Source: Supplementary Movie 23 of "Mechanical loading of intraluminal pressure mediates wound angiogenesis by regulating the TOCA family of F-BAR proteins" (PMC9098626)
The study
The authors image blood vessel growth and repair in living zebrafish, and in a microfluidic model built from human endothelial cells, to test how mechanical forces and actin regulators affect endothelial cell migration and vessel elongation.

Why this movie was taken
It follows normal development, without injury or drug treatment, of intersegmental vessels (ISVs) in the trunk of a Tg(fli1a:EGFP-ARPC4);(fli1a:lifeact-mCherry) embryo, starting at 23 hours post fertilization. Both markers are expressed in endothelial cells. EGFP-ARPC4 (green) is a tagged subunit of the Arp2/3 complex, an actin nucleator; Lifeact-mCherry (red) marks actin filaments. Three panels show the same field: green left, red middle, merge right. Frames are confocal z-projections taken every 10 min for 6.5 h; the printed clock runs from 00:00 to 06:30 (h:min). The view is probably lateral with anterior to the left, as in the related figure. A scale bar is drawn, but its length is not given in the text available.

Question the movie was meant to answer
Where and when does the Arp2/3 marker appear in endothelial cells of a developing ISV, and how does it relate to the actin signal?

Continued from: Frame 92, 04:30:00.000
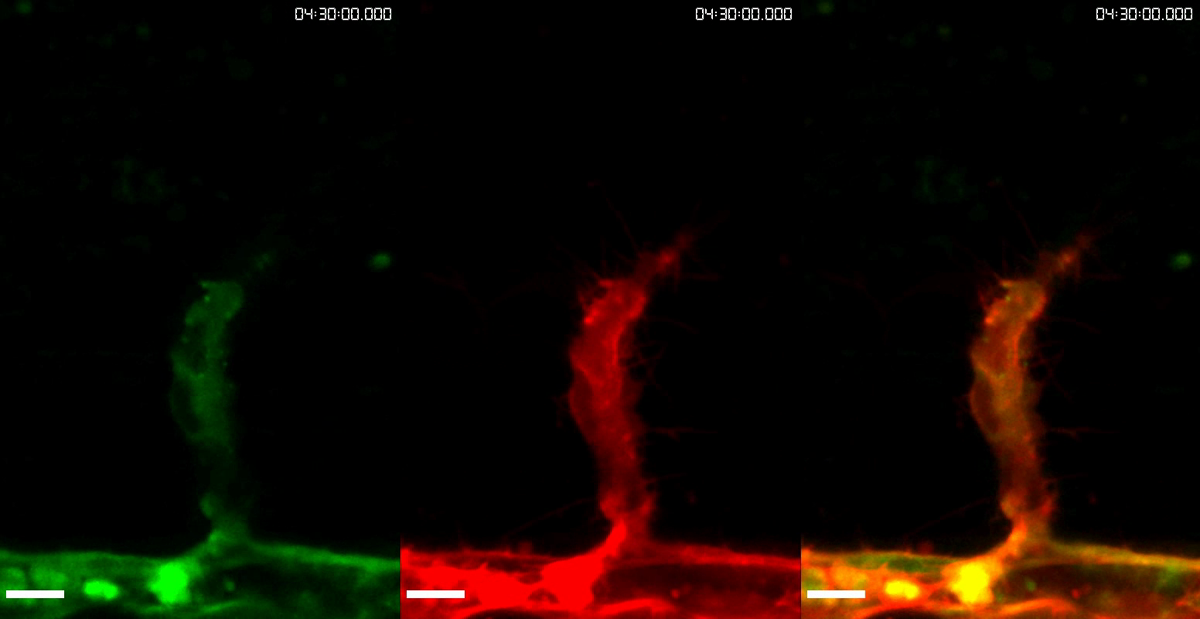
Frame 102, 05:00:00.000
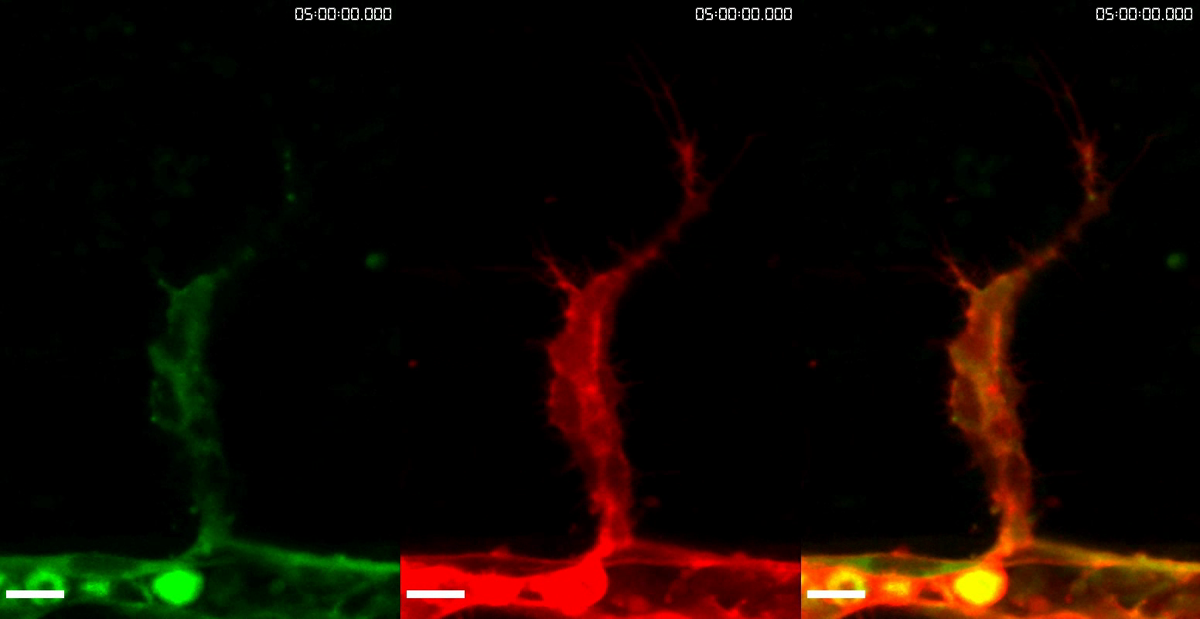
The tip cell breaks out of its long stall: its leading process lengthens steadily and then turns from a slanting course to a dorsal one. A long Lifeact-marked filopodium points dorsally by 4:40, before the thicker process bends that way. Filopodia fan out at 4:50, and by 5:00 an actin-rich segment has followed, suggesting that filopodia find the path first. The stall and bend may reflect passage near the horizontal myoseptum, but somites are unlabelled. The cell body hardly climbs, so the process is stretching ahead of it.

ARPC4 forms a short row of spots in the new dorsal segment by 5:00, where Lifeact is also strong, while the filopodia beyond stay largely unmarked. This fits branched actin supporting the growing process, although vesicles are possible. The old shoulder protrudes again from 4:50, with ARPC4 along its edge, so commitment to one direction is incomplete.

The marker-rich body in the aorta becomes smooth and round, which favours cell rounding; its cause is unclear.

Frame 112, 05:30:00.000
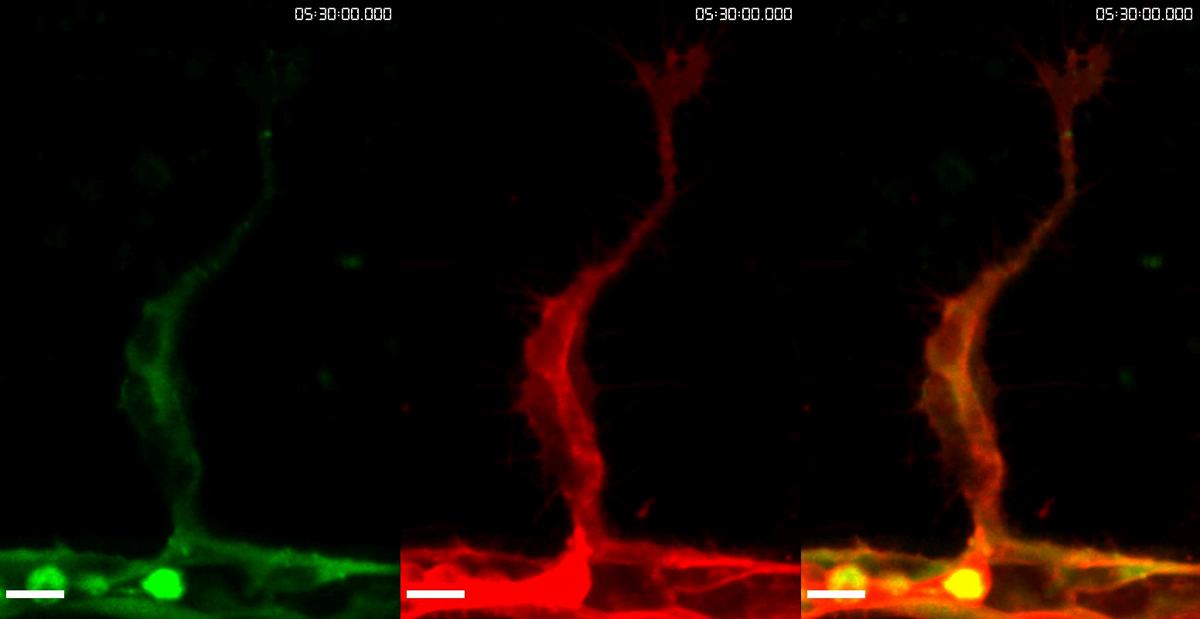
The tip cell turns its exploratory front into a broad sheet, the most lamellipodium-like structure so far. At 5:10 it is still testing two routes, with branching filopodia dorsally and a thicker spike running off sideways from the bend, which carries a short row of ARPC4 spots. By 5:20 the dorsal filopodia are joined by a webbed, triangular front; by 5:30 the side spike has shrunk to a faint remnant and the front has spread into lobes on a thin stem, higher than before. It may be nearing the level where neighbouring ISVs join, but no partner is visible.

Lifeact fills this sheet only moderately, and ARPC4 is faint and diffuse there, with its clearest spot in the stem behind. Branched actin could still build the sheet, since thinness lowers signal, but the spots do not mark its leading edge.

The old shoulder protrusion withdraws, settling the competition noted at 5:00. Along the cell bodies, a lengthwise band of Lifeact with raised ARPC4 becomes more continuous, probably a border, an overlap between two cells or the narrow rear of the tip cell. Dim flanks with filopodia show on both sides of it by 5:30. Their weaker signal suggests thin parts of other cells, perhaps including one that expresses less of both markers.

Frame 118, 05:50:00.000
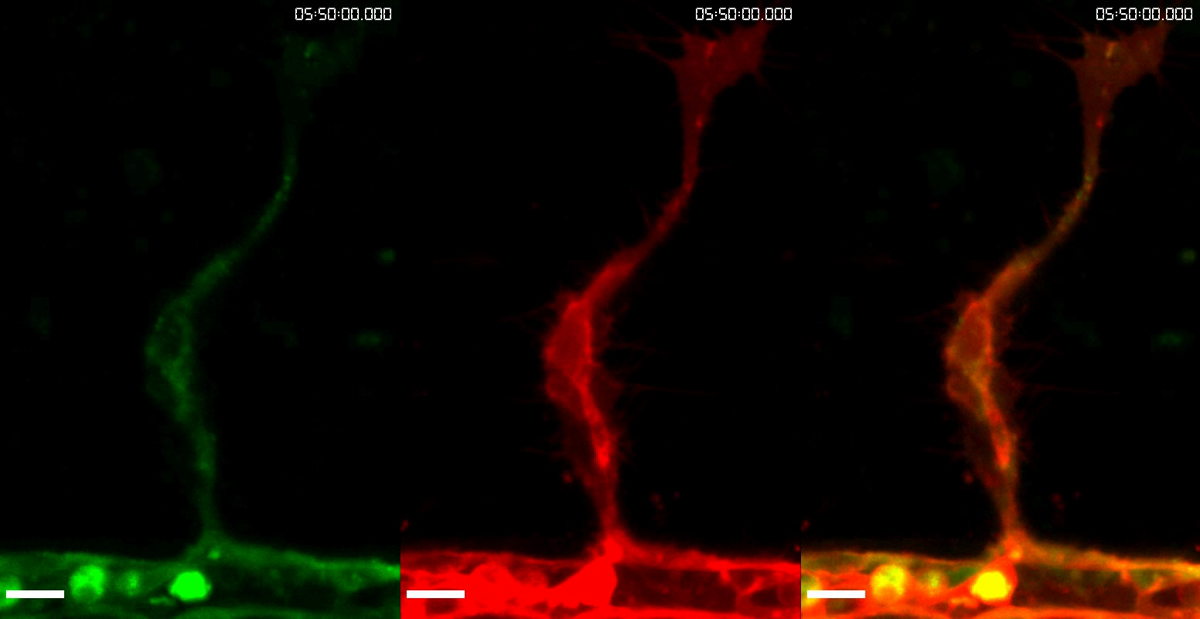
The tip cell is spreading its front sideways rather than pushing up a single spike. By 5:40 the lobes have closed into a fuller sheet with a fan of filopodia, and by 5:50 this is a broad triangle reaching both ways along the trunk axis, highest on one side. It now lies almost at the upper limit of the imaged field, so further dorsal growth cannot be followed. In other zebrafish ISVs, tip cells branch like this at the roof of the neural tube before joining their neighbours, so it has probably reached that level; no contact is visible.

ARPC4 rises in the sheet more than Lifeact does, though it remains weak, and by 5:50 a clear spot lies inside it close to a Lifeact-rich patch. This hints at local branched actin, though thickening or a vesicle is possible, and filopodia stay largely unmarked.

Behind the front, the slanting stem thickens and gains ARPC4, suggesting that cytoplasm is following. Lower down, the Lifeact-rich streak along the stalk now ends bluntly well above the aorta, with an ARPC4 patch at its end. It looks like the tapered rear of the tip cell, drawn out behind its body. A much dimmer flap with filopodia covers the flank beside it, probably another cell. The upper presumed nuclei barely climb.

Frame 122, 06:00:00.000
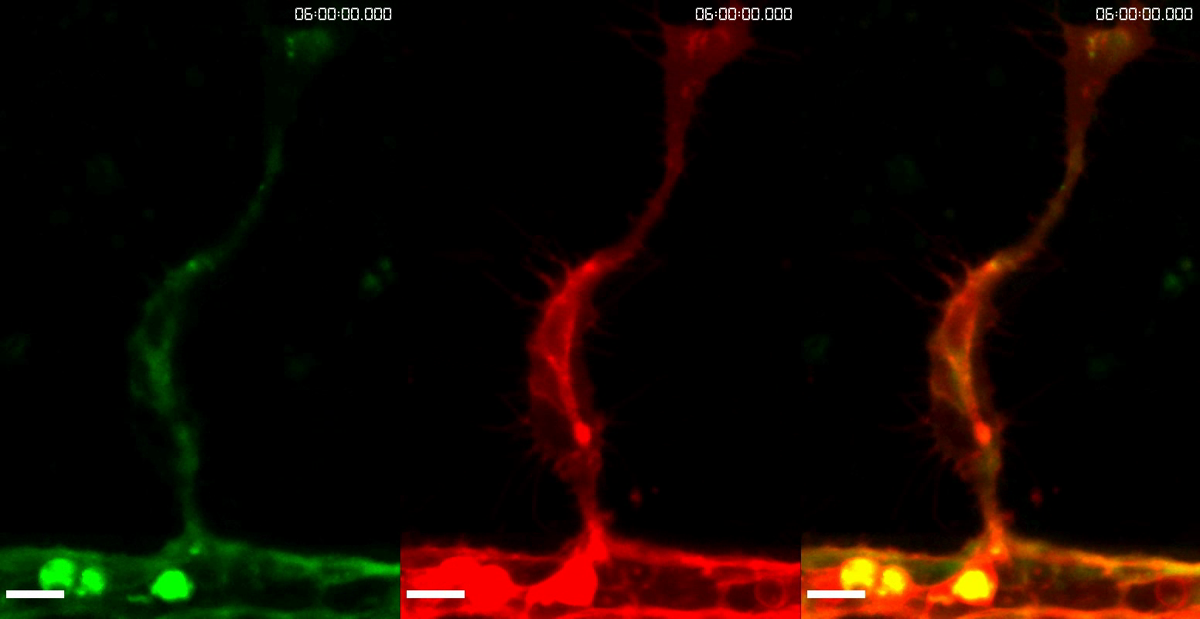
The tip cell concentrates ARPC4 in its spread front, which now meets the upper limit of the imaged field, so its dorsal margin is out of view. The single spot of 5:50 has become a small cluster within a broader diffuse rise, and the brightest ARPC4 coincides with the brightest Lifeact patch. This strengthens the case for branched actin in the sheet, although vesicles or thickening of the front could contribute. The filopodia reaching sideways stay largely unmarked, and no partner vessel is visible.

At its other end the tip cell appears to be pulling in its rear. The Lifeact streak has condensed into a knob at its lower end, slightly higher above the aorta than the streak's end at 5:50. ARPC4 peaks there too, above the level in the stalk on either side, so this is not an Arp2/3-free structure; local thickness may explain part of both signals. A contracting cell rear or a remodelling junction would each fit.

Filopodia fan out where the upper body meets the stem, with an ARPC4 spot at that bend. Beside the knob, the dim flap bristles with short filopodia around a dark area, probably a nucleus. Its Lifeact is about a third of that in the two cell bodies above, so it is probably a third cell that expresses the reporters weakly.

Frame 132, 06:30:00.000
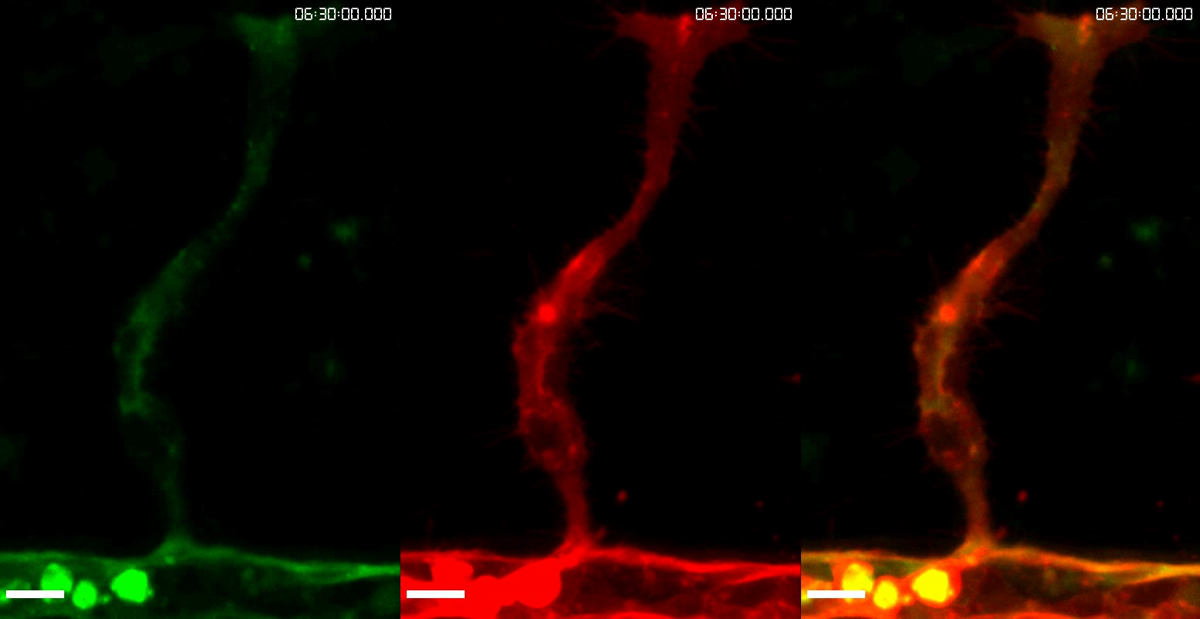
The tip cell draws its rear up the vessel while its front extends along the trunk axis. The Lifeact knob climbs from the lower stalk through the mid-stalk at 6:10 to the bend below the stem by 6:30, rising over 40 minutes through more than a quarter of the visible vessel's height. The Lifeact-rich body above it shifts into the stem. This is most simply the trailing end of the tip cell retracting past its neighbour, though a moving junction is possible. Raised ARPC4 accompanies the knob at 6:10–6:20 and less clearly at 6:30.

Ahead of it, the front opens from a triangle into a T with two arms bearing filopodia. Its dorsal centre runs out of the imaged field, so the T may be partly the lower portion of a larger structure and any further rise is unseen. This resembles the branching that precedes anastomosis in other ISVs, but no partner vessel is visible. The stem thickens and gains diffuse ARPC4, so cytoplasm is probably moving forward. The front's ARPC4 cluster becomes a diffuse rise, brightest by 6:30 where Lifeact is also strongest. A row of ARPC4 spots appears in the stem at 6:10–6:20, then fades. Such brief spots fit either actin patches or vesicles, and filopodia remain largely unmarked.

Below the tip cell, a second body richer in ARPC4 and, beneath it, the dim presumed third cell form the stalk. The third cell keeps its place around a dark oval, and its trailing filopodium of 6:10 is gone by 6:20.

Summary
An intersegmental vessel grows as an endothelial tip cell extends actin-driven protrusions, selects one and draws its cell body after it. From 0:00 to 0:50 the tip cell left the dorsal aorta, resolved a two-lobed front into one process and nearly doubled the sprout's height. It then stalled while probing with filopodia, and a probable nucleus moved from the aortic attachment into the sprout by 1:40. Around 2:00–2:20 the cell smoothed and most likely divided. From 3:00 to 4:30 the leading cell abandoned its original front and grew a new one from its opposite shoulder, while two cell bodies slid past each other and their order along the sprout reversed. From 4:40 a thin process stretched ahead and turned dorsally. It spread into a sheet by 5:30 and a T-like shape by 6:30, although its dorsal part left the imaged field from 6:00. Meanwhile the tip cell's probable rear withdrew up the stalk (5:50–6:30), leaving a second cell and a dimmer presumed third cell below. The front resembles the branching that precedes joining of neighbouring vessels in other zebrafish embryos, but no contact, and no clear lumen in the sprout, was seen. VEGF guidance is known from other work and was not tested here.

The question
The movie answers partly. ARPC4 appears throughout the sprout as a diffuse signal, strongest in thicker regions, with transient spots near the front (0:00), in the shaft, at some filopodial bases (1:50) and in new protrusions (3:00–3:20, 5:00). Lifeact overlaps it broadly but extends further, into filopodia where ARPC4 is little seen. Co-enrichment is clear at the 3:20 tip, in the spread front at 6:00 and 6:30, and at the rear knob at 6:00. In the front, mean ARPC4 roughly tripled from 5:30 to 6:30 while Lifeact rose by about two fifths, so the early sheet was ARPC4-poor and gained it later; display scaling of weak signals could exaggerate this. Spots come and go with remodelling, but ten-minute intervals cannot show whether ARPC4 precedes actin at single sites. Thickness, expression level, vesicles and true Arp2/3 activity cannot be separated.

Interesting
First, the tip cell lost most filopodia around its probable division and most ARPC4 spots by 2:10, and both returned soon afterwards. Yet filopodial dynamics at the front changed little in other dividing ISV tip cells (PMC4610218), so this pause may be particular to this cell. I am fairly confident of division, less so of the link; a histone reporter with one-minute imaging would test both.

Second, a compact Lifeact knob climbed the stalk from 5:50 to 6:30, with raised ARPC4 for most of that time. It could be the tip cell's retracting rear, or a remodelling junction, and Arp2/3 may act there as well as at the front. I am confident that it climbed and moderately confident that it is a rear; single-cell labelling, VE-cadherin and myosin reporters would tell.

Third, weakly labelled round bodies lay in the aortic region from the start, and much brighter ones, rich in both markers, appeared there from about 4:10 and persisted. They could be rounding endothelial cells, dying cells or fli1a-expressing blood cells. I am confident they appear but not what they are; a blood-lineage reporter, a death marker and photoconversion of aortic cells would distinguish these.

